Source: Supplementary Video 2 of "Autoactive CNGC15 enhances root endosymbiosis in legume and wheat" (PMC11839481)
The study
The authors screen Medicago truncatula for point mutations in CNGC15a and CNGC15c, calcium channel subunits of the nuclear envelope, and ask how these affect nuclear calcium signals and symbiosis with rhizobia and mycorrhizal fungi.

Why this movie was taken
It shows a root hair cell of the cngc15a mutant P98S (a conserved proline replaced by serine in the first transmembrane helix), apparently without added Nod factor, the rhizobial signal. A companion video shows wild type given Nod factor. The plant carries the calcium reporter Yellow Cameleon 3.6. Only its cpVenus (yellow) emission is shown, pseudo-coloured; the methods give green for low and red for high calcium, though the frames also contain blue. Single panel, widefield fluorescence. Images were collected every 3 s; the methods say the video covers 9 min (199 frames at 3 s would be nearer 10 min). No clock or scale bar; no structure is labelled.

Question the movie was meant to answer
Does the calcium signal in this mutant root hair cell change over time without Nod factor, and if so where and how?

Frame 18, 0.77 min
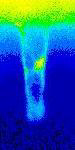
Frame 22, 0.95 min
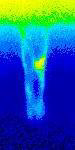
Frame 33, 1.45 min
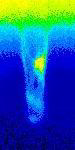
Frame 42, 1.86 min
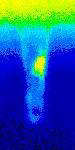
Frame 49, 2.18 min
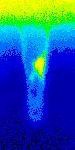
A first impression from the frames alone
Slow, irregular nuclear cpVenus rises instead of sharp spikes, apparently without Nod factor. Seen: the strong nuclear area and core grow over about 0.8-1.9 min and again over 3.1-3.5 min. They plateau, fall to a low at 6.27 min, peak near 7.05 min and return by about 8.1 min. Known: Nod-factor spikes rise within seconds and repeat at roughly minute intervals. Inference: P98S may make CNGC15a leaky or slow to close, so the envelope store is partly drained and refilled and each release is low, broad and rare. The first two rises came without the hair sharpening, so refocus does not explain them. Nuclear reshaping still could.

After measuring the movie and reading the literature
Slow nuclear brightening without proof of calcium rises
In one mutant root hair the nucleus slowly looks brighter, but in two of three episodes this is mostly its visible outline growing, and in the third much of the picture jumps at once, so this one-colour movie does not show slow calcium releases.

What could not be tested comes first: this movie has one colour, one cell and no depth information, so calcium cannot be separated from movement directly.

P98S makes CNGC15a autoactive, and the authors present this hair as spontaneously spiking without Nod factor. The first reader saw slow, irregular brightening and proposed a leaky, slow-to-close channel.

The brightening exists. The nuclear peak climbs 73.3 to 79.8 at about 0.7-1.9 min and 77.5 to 81.0 at about 3.0-3.5 min, sinks to about 75 near 6.25 min, reaches 85-86.6 and returns to about 78.5.

Two of the three rises are dominated by a growing outline. Measured relative to its own peak, the nucleus grows x1.94 and x1.30, while peak grows x1.10 and x1.05. Eight of eight selected wild-type spikes raised the peak x1.05-1.08 with area almost unchanged, x0.96-1.06. More nucleus, or cytoplasm around it, came into view. The remaining rise is a step: at frame 141 nucleus, rim, lower hair, root band and nearby background jump together, and the nucleus shifts by about a pixel. Its later decline conserves integrated signal, x1.01.

Several measurements go against a purely optical reading. The first rise's peak gain exceeds that of each wild-type spike. Simulation shows that outline growth alone explains it only with strong blur, and does not explain the second rise. Hair-tip blurring, which at first suggested focus drift, does not survive correction for tip brightness or detrending, so focus drift in those rises is possible but not shown. Whether the nucleus moved, reshaped or changed focus is untested, and a calcium share remains possible.

Sharp spikes were not found: 0 mutant events above 0.36 of a wild-type spike, against 11-12 in wild type, with 67-70% recovery of half-size spikes. This concerns one illustrative movie and does not contradict the paper, whose claims rest on YFP/CFP ratios: brief spikes in 5 of 8 plants, about 2-5 per 10 min, at normal resting ratio.

The nearest paper, PMC6539980, already warns that thickness, streaming and focus alter the signal and can make a perinuclear spike seem gradual. The nearest slow ratio signals are rare humps after CaM2 silencing in cngc15aGOF/dmi1-1.

Conclusion: timings partly confirmed; the leaky-channel mechanism is not supported. Movement, reshaping or focus is the likeliest main cause (about 70%, inference); a slow calcium contribution is about 15%. Decisive test: the simultaneous CFP channel. Parallel change means movement, opposite change means calcium.

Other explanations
1) Slow nuclear calcium elevation contributing to the peak gain: about 15%; the leaky, slow-to-close channel with store drain and refill as its mechanism: about 5%, untested. For: peak gain is as large as WT spikes, and size alone does not explain rise 2; P98S is autoactive. Against: outline growth is not a calcium signature in 8 of 8 WT spikes; the third rise is a step across several regions; the representative P98S ratio trace shows brief spikes and resting ratio equals WT (5 mutants).
2) At least one ordinary spike hidden in the movie: about 25%, compatible with the main explanation. For: captioned as spontaneous spiking; about 2-5 spikes per 10 min in Fig. 2c; f141-157 is confounded by the step. Against: 0 events above 0.36, but sensitivity to half-size spikes is only 67-70% and smaller ones were not tested.
3) Focus drift alone in rises 1-2: possible, not demonstrated. Refocus or sample shift at f141: likely.
4) Bleaching, lamp change or saturation: under 5%; root band varies about 2 index units, top colours hardly reached.

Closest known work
Nearest: PMC6539980 (opened, passages), a review of symbiotic calcium imaging. Same: fluorescence depends on thickness, streaming and motion in and out of focus; streaming affects nuclear shape and motion; a gradual start of a perinuclear spike could be artefact; parallel YFP and CFP changes reveal movement. Differs: not this mutant or movie. What is left as new: only the description of this one movie.
PMC11839481 (source, opened): spontaneous brief P98S spikes; the CaM2-RNAi humps in cngc15aGOF/dmi1-1 are the nearest slow ratio signal, in another background.
PMC9060481 (opened, passages): holo-CaM2 suggested to close CNGC15s after each release; near the slow-to-close idea, not P98S.
PMC3982112 (opened, passages): root-hair nuclei move, and the cytoskeleton affects position and shape.
PMC5835324 (opened, passages): nuclear and cytoplasmic sensors, spike period 100-120 s.
PMC12284214 (not opened; search abstract only): CaM inhibits CNGC15 currents.

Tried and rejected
Focus drift proven by tip sharpness in rises 1-2: dropped, because the correlation fails after brightness normalisation or detrending. Outline size alone as the cause of peak gain: enough for rise 1 only if blur sigma is about 1.5 px or more, not enough for rise 2. Colour-map nonlinearity as the cause of area growth: survives gamma 0.5-2; at gamma 2, however, WT spikes shrink the area (x0.82), so area neutrality in WT depends on the colour map. Bleaching or lamp change, repeated frames, saturation: rejected. Measurement blind to calcium: rejected, it recovers WT spikes. Sharp mutant spikes: 0 above 0.36, incomplete sensitivity.

